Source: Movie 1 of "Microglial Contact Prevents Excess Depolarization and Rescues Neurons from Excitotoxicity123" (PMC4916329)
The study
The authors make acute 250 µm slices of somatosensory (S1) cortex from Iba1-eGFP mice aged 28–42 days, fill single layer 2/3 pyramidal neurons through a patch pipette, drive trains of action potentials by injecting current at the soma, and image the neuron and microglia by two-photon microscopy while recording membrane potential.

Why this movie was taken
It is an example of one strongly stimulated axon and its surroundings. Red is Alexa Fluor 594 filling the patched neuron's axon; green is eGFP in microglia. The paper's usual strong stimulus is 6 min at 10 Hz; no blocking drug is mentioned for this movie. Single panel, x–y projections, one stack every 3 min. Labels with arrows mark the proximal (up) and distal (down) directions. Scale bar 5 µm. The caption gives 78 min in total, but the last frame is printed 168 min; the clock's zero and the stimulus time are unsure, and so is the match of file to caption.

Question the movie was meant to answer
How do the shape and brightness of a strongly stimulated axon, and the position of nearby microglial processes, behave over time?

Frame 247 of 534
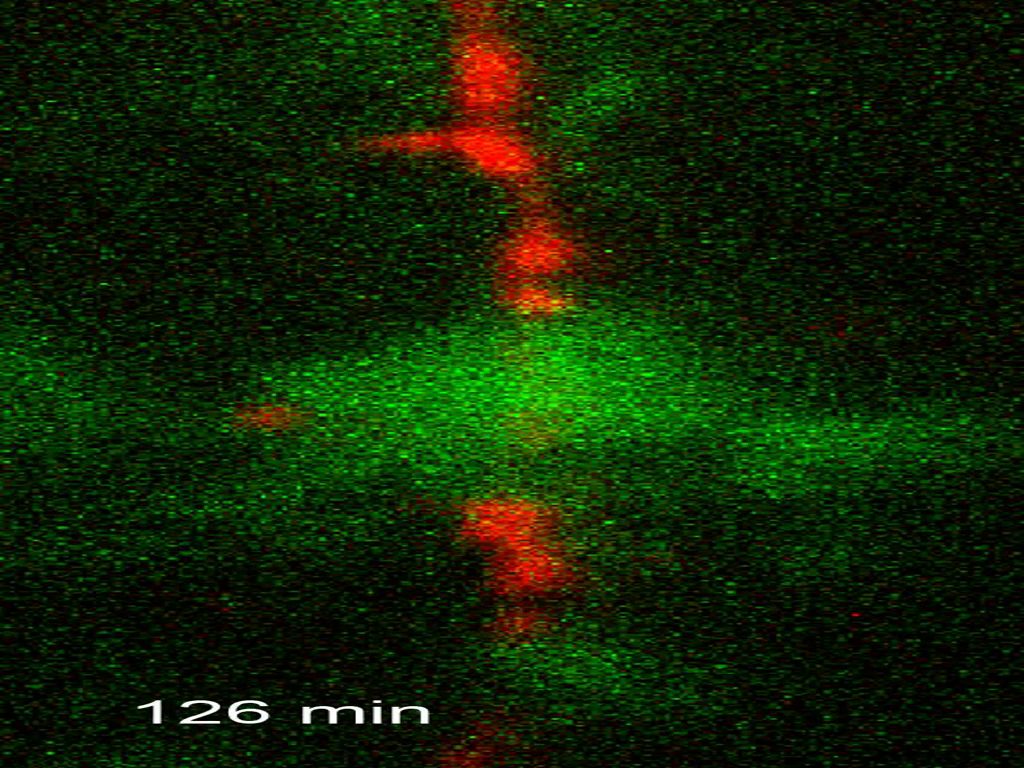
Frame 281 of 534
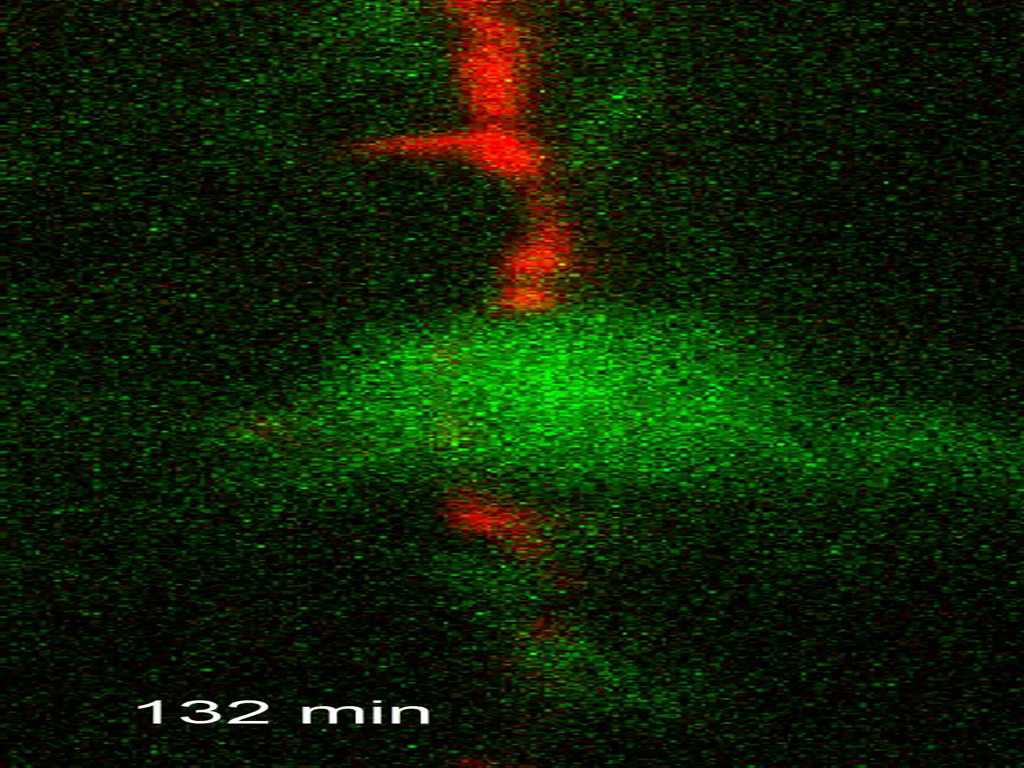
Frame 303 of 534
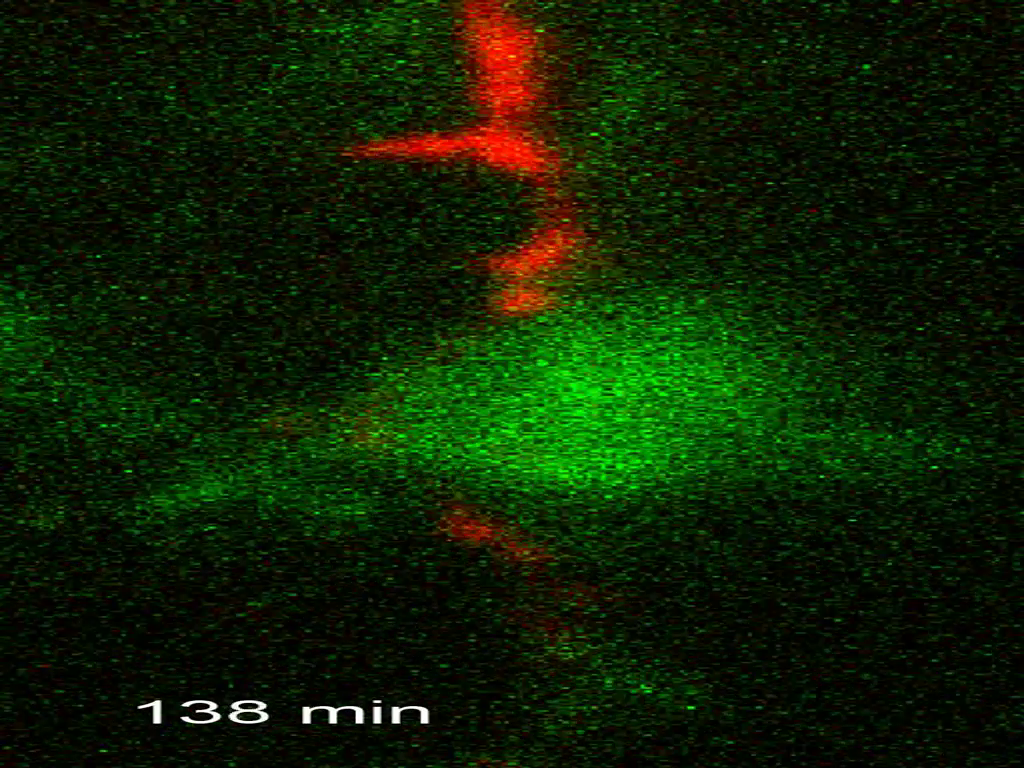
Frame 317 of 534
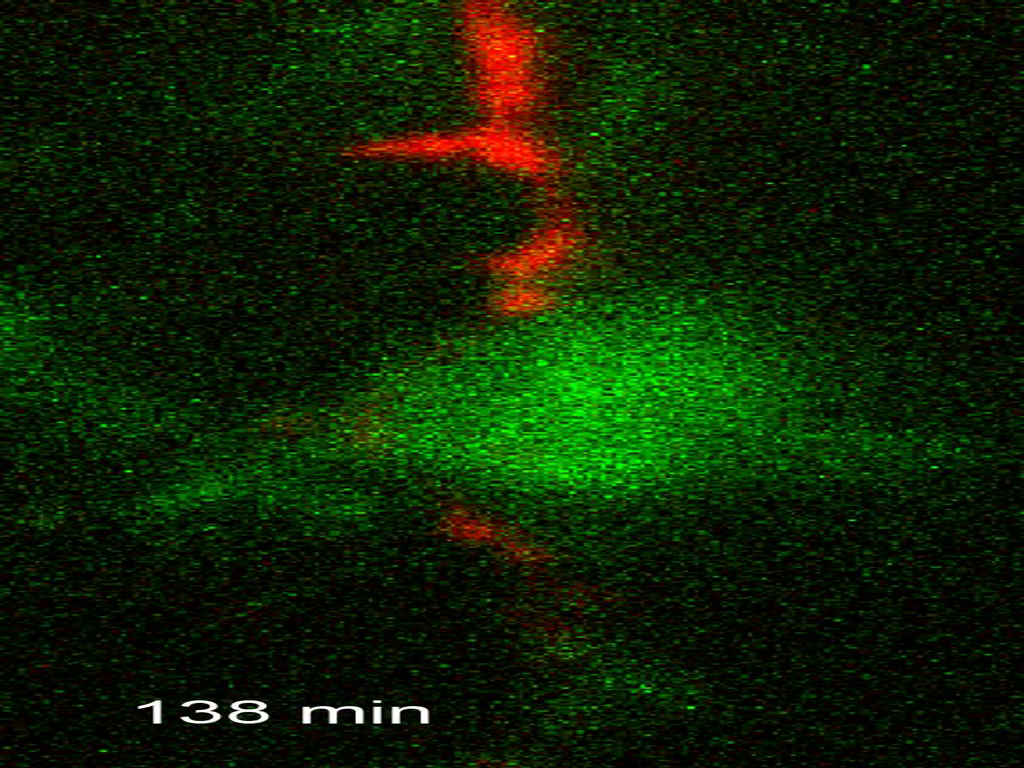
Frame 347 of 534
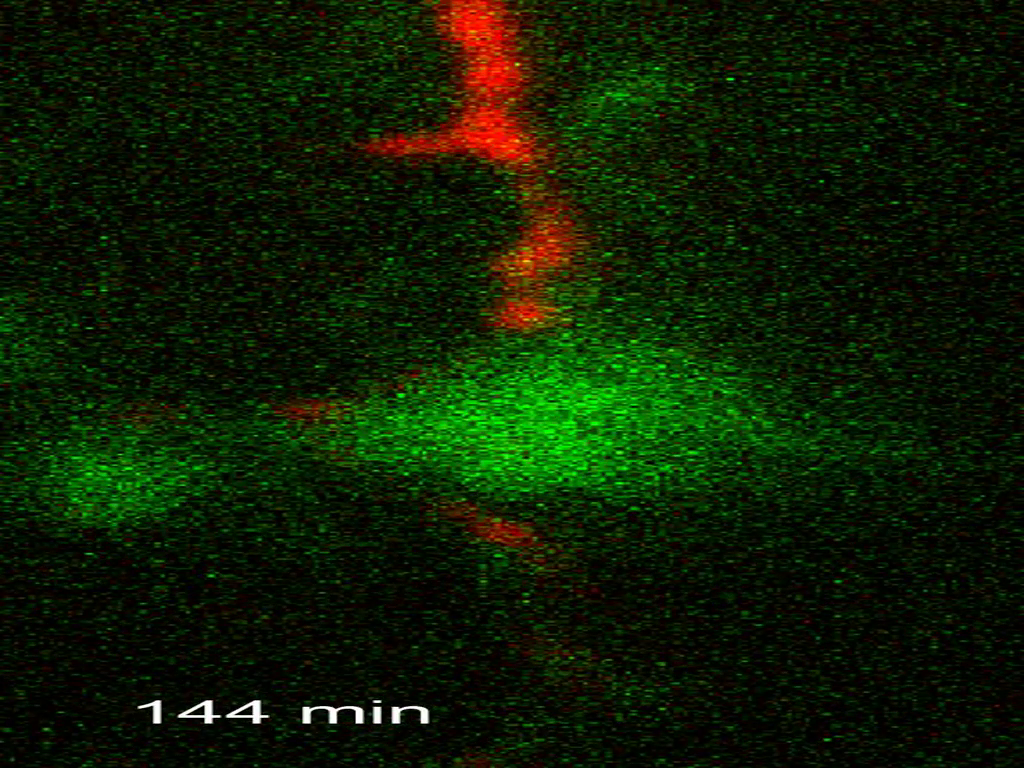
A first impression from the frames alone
The axon bows around the microglial mass, first slipping to its flank and then following its edge. Seen: as eGFP condenses across the axon, the straight dye path becomes a faint curve on the collateral side. Up to 132 min the path lies within the projected mass. By 138 min it lies on the edge, although the mass withdrew from that flank between 135 and 138 min. From 138 to 144 min the dye spot and the mass edge move outward together, and by 150 min they move inward together. The branch point stays in place until 147 min. Inference: the axon probably slid off a rounded microglial structure and was then held aside by it. The 135-138 min step shows that simple sideways pushing is not the whole story. Microglia moving a live axon by micrometres within minutes would be a mechanical interaction, beyond sensing or contact.

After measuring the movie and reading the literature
Overworked axon bends aside at a microglial mass
In one recorded axon, soon after microglial processes balled up across it, a thin dye-filled strand lay up to about two and a half micrometres to one side near the edge of the ball, and it stayed there even when the ball shrank away; what moved it is not known.

First, what is missing. This is one event in one axon (1 of 1 in Movie 1, 0 of 1 in Movie 2), seen in projection every 3 min. The tests that would show microglial force (3D trace, labelled neighbours, block of microglial contractility) cannot be run here, and a control I could run went partly against it.

An overdriven cortical axon, swollen into beads, is covered by condensing microglial processes. Over the next few time points most dye leaves the covered stretch, and a thin strand remains off to the left. The first reader saw this correctly; the strand is clear in red alone.

The mass forms across a straight axon at 123-126 min. The strand appears 1 µm to the left at 129 min, inside the outline of the mass, holds until 135 min, moves out to 2.6 µm at 144 min and part-way back by 150 min. The branch point stays within 0.3 µm, though the lower bead also shifts left. At 135-138 min the edge withdraws 0.3-0.4 µm while the strand moves out 0.9 µm, as described. The joint outward move at 138-144 min is weak for the mass (0.06-0.26 v 0.67 µm).

Does the strand follow the edge? Its shape matches edges from other times as well as its own, so shape is no evidence. Its distance from the edge is smallest at its own time at 144, 147 and 153 min, but not at five other times. From 153 to 165 min it stays out while the edge recedes to 1.3 µm away, so the mass is not needed to hold it then.

The apex is the junction with a leftward collateral. A spot on that collateral travels left with it at 135-144 min, and the strand is a kink rather than an arc at 144-153 min, though not at 132 or 141 min. A pull along the collateral is as good an account as a push by the mass. The first jump has no intermediate and the strand carries little of the lost dye, so identity with the axon is inferred from its joining both stumps and the collateral. The picture is stretched about twofold sideways.

Movie 2 shows a similar mass without such a bow. The paper, all five figures and text read, reports wrapping and pinching off, which covers the dye loss, but not the displacement. Nearest opened: microglial contact stretching spines, 2 of 31 (PMC5964317).

Verdict: a real displacement in projection, unreported in the source, n = 1; its cause is untested, and 'slipped off and held aside' is not favoured.

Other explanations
Probabilities overlap; each is on the same single event.

1. Collateral traction (35%): a point pull through the collateral, perhaps by a second green process at far left at 141-147 min. FOR: apex sits at the collateral junction; apex and collateral spot shift left by 132 and 162 px at 135-144 min; with equal numbers of parameters a kink at the junction fits better than a parabola at 144-153 min (14.5 v 18.6, 11.3 v 12.9, 11.7 v 16.7, 13.7 v 22.5 px); strand stays out when the mass shrinks. AGAINST: parabola fits better at 132 and 141 min (5.5 v 6.3, 13.3 v 17.4 px) and equal at 135; the collateral spot moves right at 132-135 min; apex relaxes at 147-150 min while the spot does not; the green process lies below, not on, the collateral; no test of tension.

2. Slack or buckling of a swollen, degenerating axon (20%). FOR: dye loss, distal fading, lower bead also shifts left, proximal break-up after 147 min. AGAINST: segment ends do not approach each other, so projected path must lengthen by about 30%, though slack in z could supply it.

3. Another dye-filled neurite revealed as the main axon faded (20%). FOR: 528 to 446 px with no intermediate; dye at the new place is a small part of that lost; at 129 min a red spot remains at right, x~590. AGAINST: strand joins both stumps, the collateral joins its apex, it then moves a further 1.5 µm, and nothing was visible on its full course at 108 min.

4. Drift or channel bleed-through (under 5%). Branch point stable; green-to-red slope inside the mass 0.03-0.05 with no ridge. Local neuropil flow cannot be excluded, as neighbours are unlabelled.

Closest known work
NEAREST OPENED: PMC5964317 (passages), Weinhard 2018: live imaging in which microglial contact stretches whole spines in 2 of 31 cases and relocates spine heads (reported as 5/21), with tension suggested as one mechanism. Same kind: deformation of a neuronal part at microglial contact. Left as new: sideways displacement of an axon shaft by micrometres, in an overdriven cortical axon, n = 1, cause untested.

PMC4916329 (opened, source): wrapping, pinching off, repolarisation; same axon, no displacement described.
PMC4585148 (passages): microglia exert traction that deforms soft gels; ability only.
PMC10912170 (passages): microglia displace GABAergic synapses from somata; terminals, not axon bowing.
PMC8128155 (passages): review of microglial convergence on axons; cites the source for wrapping.
PMC11326398 and PMC7963485 (keyword search only): axonal swellings, axon trogocytosis; no match for displacement words.
PMC5465457 and PMC8785443 (abstract openings only, not opened): AIS wrapping; compression-induced varicosities.

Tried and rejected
Splice and repeat check: 27 clean time points. Bleed-through as source of the strand: rejected. Drift: rejected at the branch point. My own earlier use of row-by-row edge correlation as evidence: withdrawn after the other-time and mirrored-edge nulls. My first kink v parabola test gave the kink one more parameter; rerun with equal parameters, same result at 144-153 min. Pixel aspect from noise autocorrelation: inconclusive; lettering used. Single-row half-maximum edge: too noisy, replaced. Automatic path at 123, 156 and 168 min jumps to other spots; not used. Edge-apex correlation over the whole period: none. Movie 2 chord residuals: too affected by the crop edge. Ten literature searches found no paper on microglia bowing an axon; open titles and abstracts only.

